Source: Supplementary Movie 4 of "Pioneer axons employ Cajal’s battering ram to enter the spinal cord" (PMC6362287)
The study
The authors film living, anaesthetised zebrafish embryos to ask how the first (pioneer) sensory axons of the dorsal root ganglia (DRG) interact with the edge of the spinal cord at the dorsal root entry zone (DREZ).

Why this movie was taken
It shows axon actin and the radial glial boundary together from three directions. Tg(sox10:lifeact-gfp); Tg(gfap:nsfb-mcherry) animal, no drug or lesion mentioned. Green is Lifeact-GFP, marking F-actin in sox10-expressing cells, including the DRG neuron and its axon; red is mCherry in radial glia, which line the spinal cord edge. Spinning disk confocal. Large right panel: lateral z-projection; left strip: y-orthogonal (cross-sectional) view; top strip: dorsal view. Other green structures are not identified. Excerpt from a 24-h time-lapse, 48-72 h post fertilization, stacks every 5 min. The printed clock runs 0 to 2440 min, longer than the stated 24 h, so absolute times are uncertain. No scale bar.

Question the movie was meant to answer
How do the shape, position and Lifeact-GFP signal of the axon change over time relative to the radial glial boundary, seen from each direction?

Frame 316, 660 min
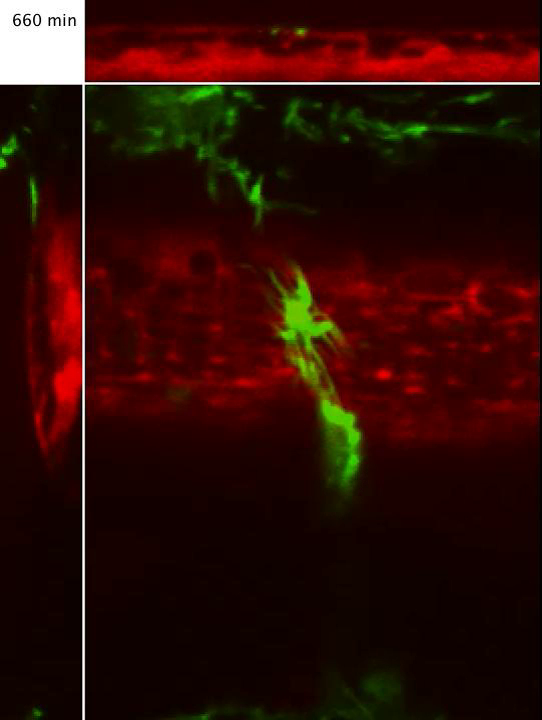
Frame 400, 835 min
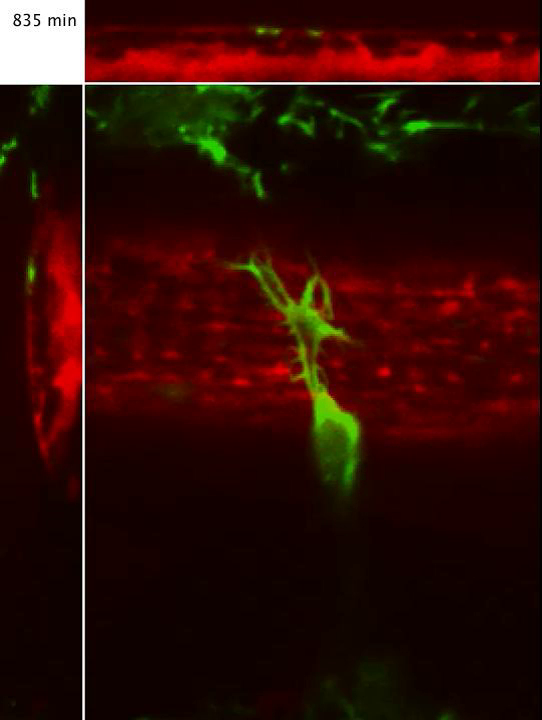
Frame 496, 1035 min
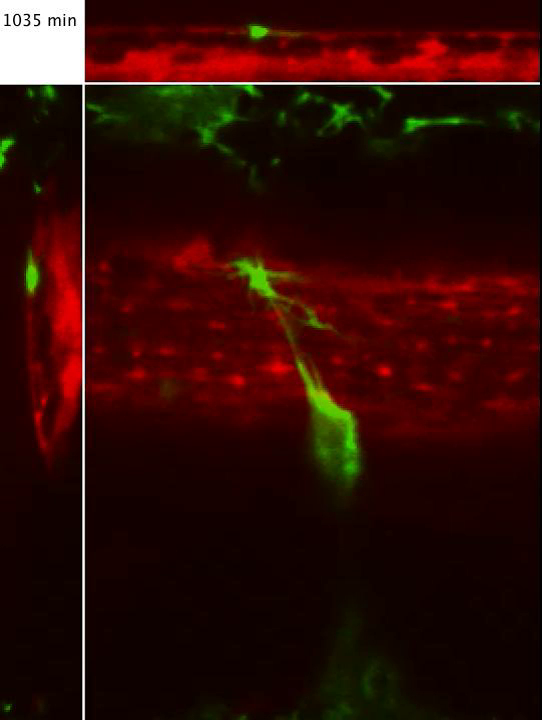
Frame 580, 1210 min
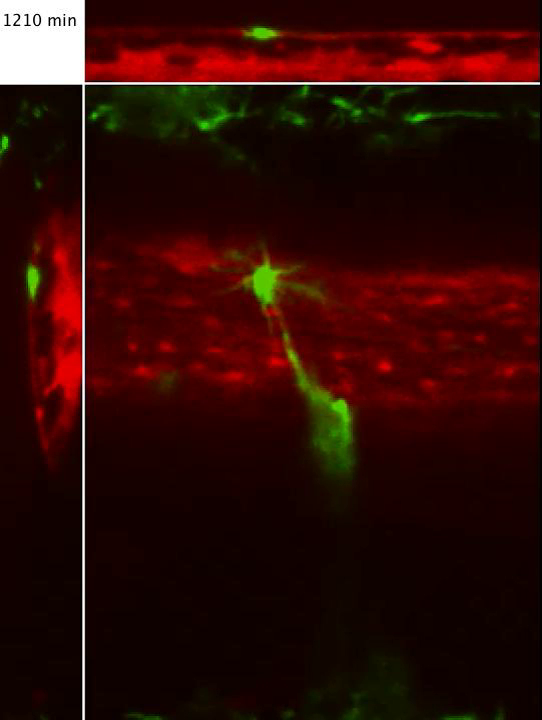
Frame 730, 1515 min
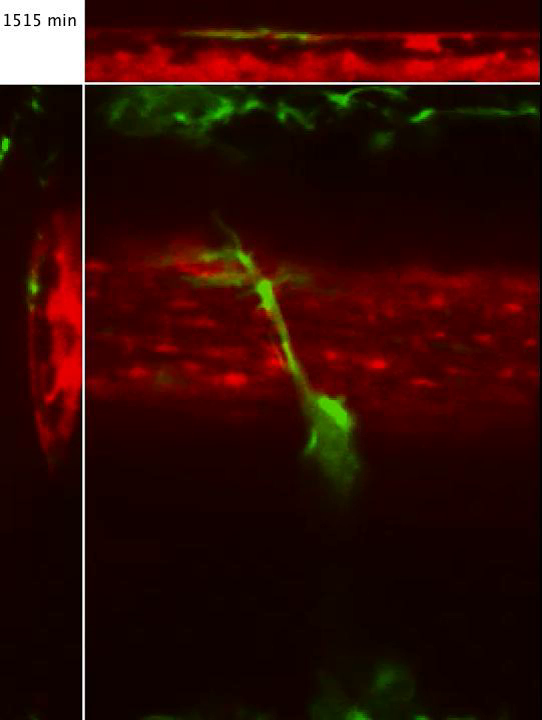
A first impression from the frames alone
The axon builds two long-lived actin foci in succession, and only the second leads to arms along the cord. Seen: a dense hub forms mid-band (frames 235-336), holds its place and dissolves into a branched junction (400-436). A new focus assembles at the dorsal margin (470) and persists to about frame 704 before arms spread. The old junction fades in place and does not slide forward. Inference: the first hub could be a failed invasion, a staging point where actin is stored, or a stalled growth cone. A hub that dissolves without a lasting arm shows that actin concentration alone does not predict branching here.

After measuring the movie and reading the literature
Growth cone rebuilds its actin core further on
In one zebrafish embryo, the tip of one pioneer sensory axon stalled with a dense actin core short of its spinal entry point, lost it, and built a second core further on, near which the cord-following arms appeared; pictures of this sequence are already printed in the source paper as before-entry and entry stages.

A pioneer sensory axon climbs the side of the spinal cord, stops at its entry zone, crosses the glial edge and sends arms along the cord. The first reader saw two dense actin foci in succession, only the second followed by arms.

Three tests are missing. The depth of the first focus cannot be read, because neither orthogonal slice passes through it. Glial dimming, the paper's sign of entry, shows at neither focus in my measure. Nothing here manipulates either focus. Cause is therefore untested.

In this one axon the two foci are real. The dense blob sits near x 300, y 320 in 10 of 11 samples of frames 231-351, and near x 260, y 280 in 26 of 26 samples of 447-747. None of 50 sampled peak positions lies between them. The exchange is slow (r = -0.95; frame-to-frame r = -0.03) and untidy, with the peak flicking forward once and back. The second focus condenses along a process already projecting from the first, while a rival branch withdraws.

Two details need correcting. Arms are visible by frames 567-609, while the second focus persists, not after 704. The clock is unusable: 196 images are each held six frames while it runs on. At five minutes per stack the hub lasts roughly 100 min as a dense blob and the second focus 250-330 min.

The simplest reading is a growth cone that stalls, then rebuilds its core on one leading process at the entry zone. The second focus assembles on the outer glial line, and a deeper element appears from about frame 579. Against a general rule, the core slid forward before frame 195, and Movie 3 shows one focus sliding all the way. Movie 2 has an early focus that fades before the lasting one. So the clear sequence is 1 of 3 untreated axons, with one weak. I saw none in the lesion or SU6656 movies, but signal there was dim. Failed invasion and actin storage stay open but unsupported. That dense actin alone does not predict arms is fair for this axon, but the first focus lay short of the entry zone.

The paper prints the sequence. By eye, Fig. 3f is the same axon, the hub labelled Pre-entry and the second focus Entry; Fig. 3d puts pre-entry actin about 19 um behind the tip. The text does not name two sites. A sister paper reports repeated actin peaks in regenerating axons. The figure's half-hour labels do not fit five-minute frames. I score it low.

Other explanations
1. Failed or aborted invasion at hub 1 (about 15%). For: dense, long stall, resembles the entry concentrate; paclitaxel causes early entry in the paper. Against: keeps many leading filopodia, whereas the paper says most retract at entry; labelled pre-entry. Depth untestable; glial red around hub 1 shows no dip (1.05-1.22 of flanks) but neither does focus 2 (about 1.0-1.1), so this counts neither way, and it also fails to reproduce the paper's dimming at entry.
2. Staging store of actin delivered to focus 2 (about 8%). For: r = -0.95, sum falls only about a third. Against: frame-to-frame r = -0.03, 0 of 50 sampled peaks in the gap; clipping prevents mass balance.
3. Chance filopodial overlap in projection, or photodamage (about 5%). Against: 10 of 11 samples hold a compact hub and the axon then continues. Not excluded by any depth data.
4. Hub 1 is a sox10+ glial process (about 2%). Against: continuous with the axon tip; the paper finds glia trail. No neuron-only label in this movie.

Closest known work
PMC6362287 (source, opened): same images; actin behind the tip before entry, then the entry concentrate, then anterior and posterior projections. Left over: the explicit two-position handoff without sliding, in 1 axon.
PMC6996490 (opened by search terms): each regenerating DRG axon makes 3.2 +/- 0.2 transient Lifeact peaks (26 min; n = 6 DRG), against about 40 min in development; Taxol prolongs them to 110 min and promotes re-entry. Same: repeated concentrates per axon, persistence rather than presence tied to success. Differs: regeneration, at the DREZ, not two sites in a developing axon.
PMC9207214, PMC5397050, PMC4529215 (search abstracts only): DREZ events around entry, or growth-cone pausing and enlargement; no two-focus succession stated there.
Growth-cone advance by consolidating one leading process is established knowledge, not checked here in a paper.

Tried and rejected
Glial-red dip as a breach test: no dip at either focus, uninformative. Orthogonal strips for hub 1 depth: the slices miss it. Actin mass balance: display clipping forbids it. Printed clock for lifetimes: it runs on while the image is held; Movie 3 has about 120 distinct images and a clock ending at 595 min, consistent with 5 min per image. Absolute length: no scale bar in the movie. Automated arm extent: it joined hub-1 branches, so region means and viewing were used. Blob tracking in Movie 5: picked up the soma. Whole-movie repeat in perturbed movies: visual only. Search for Dcc control of axon invasion: nothing directly relevant.

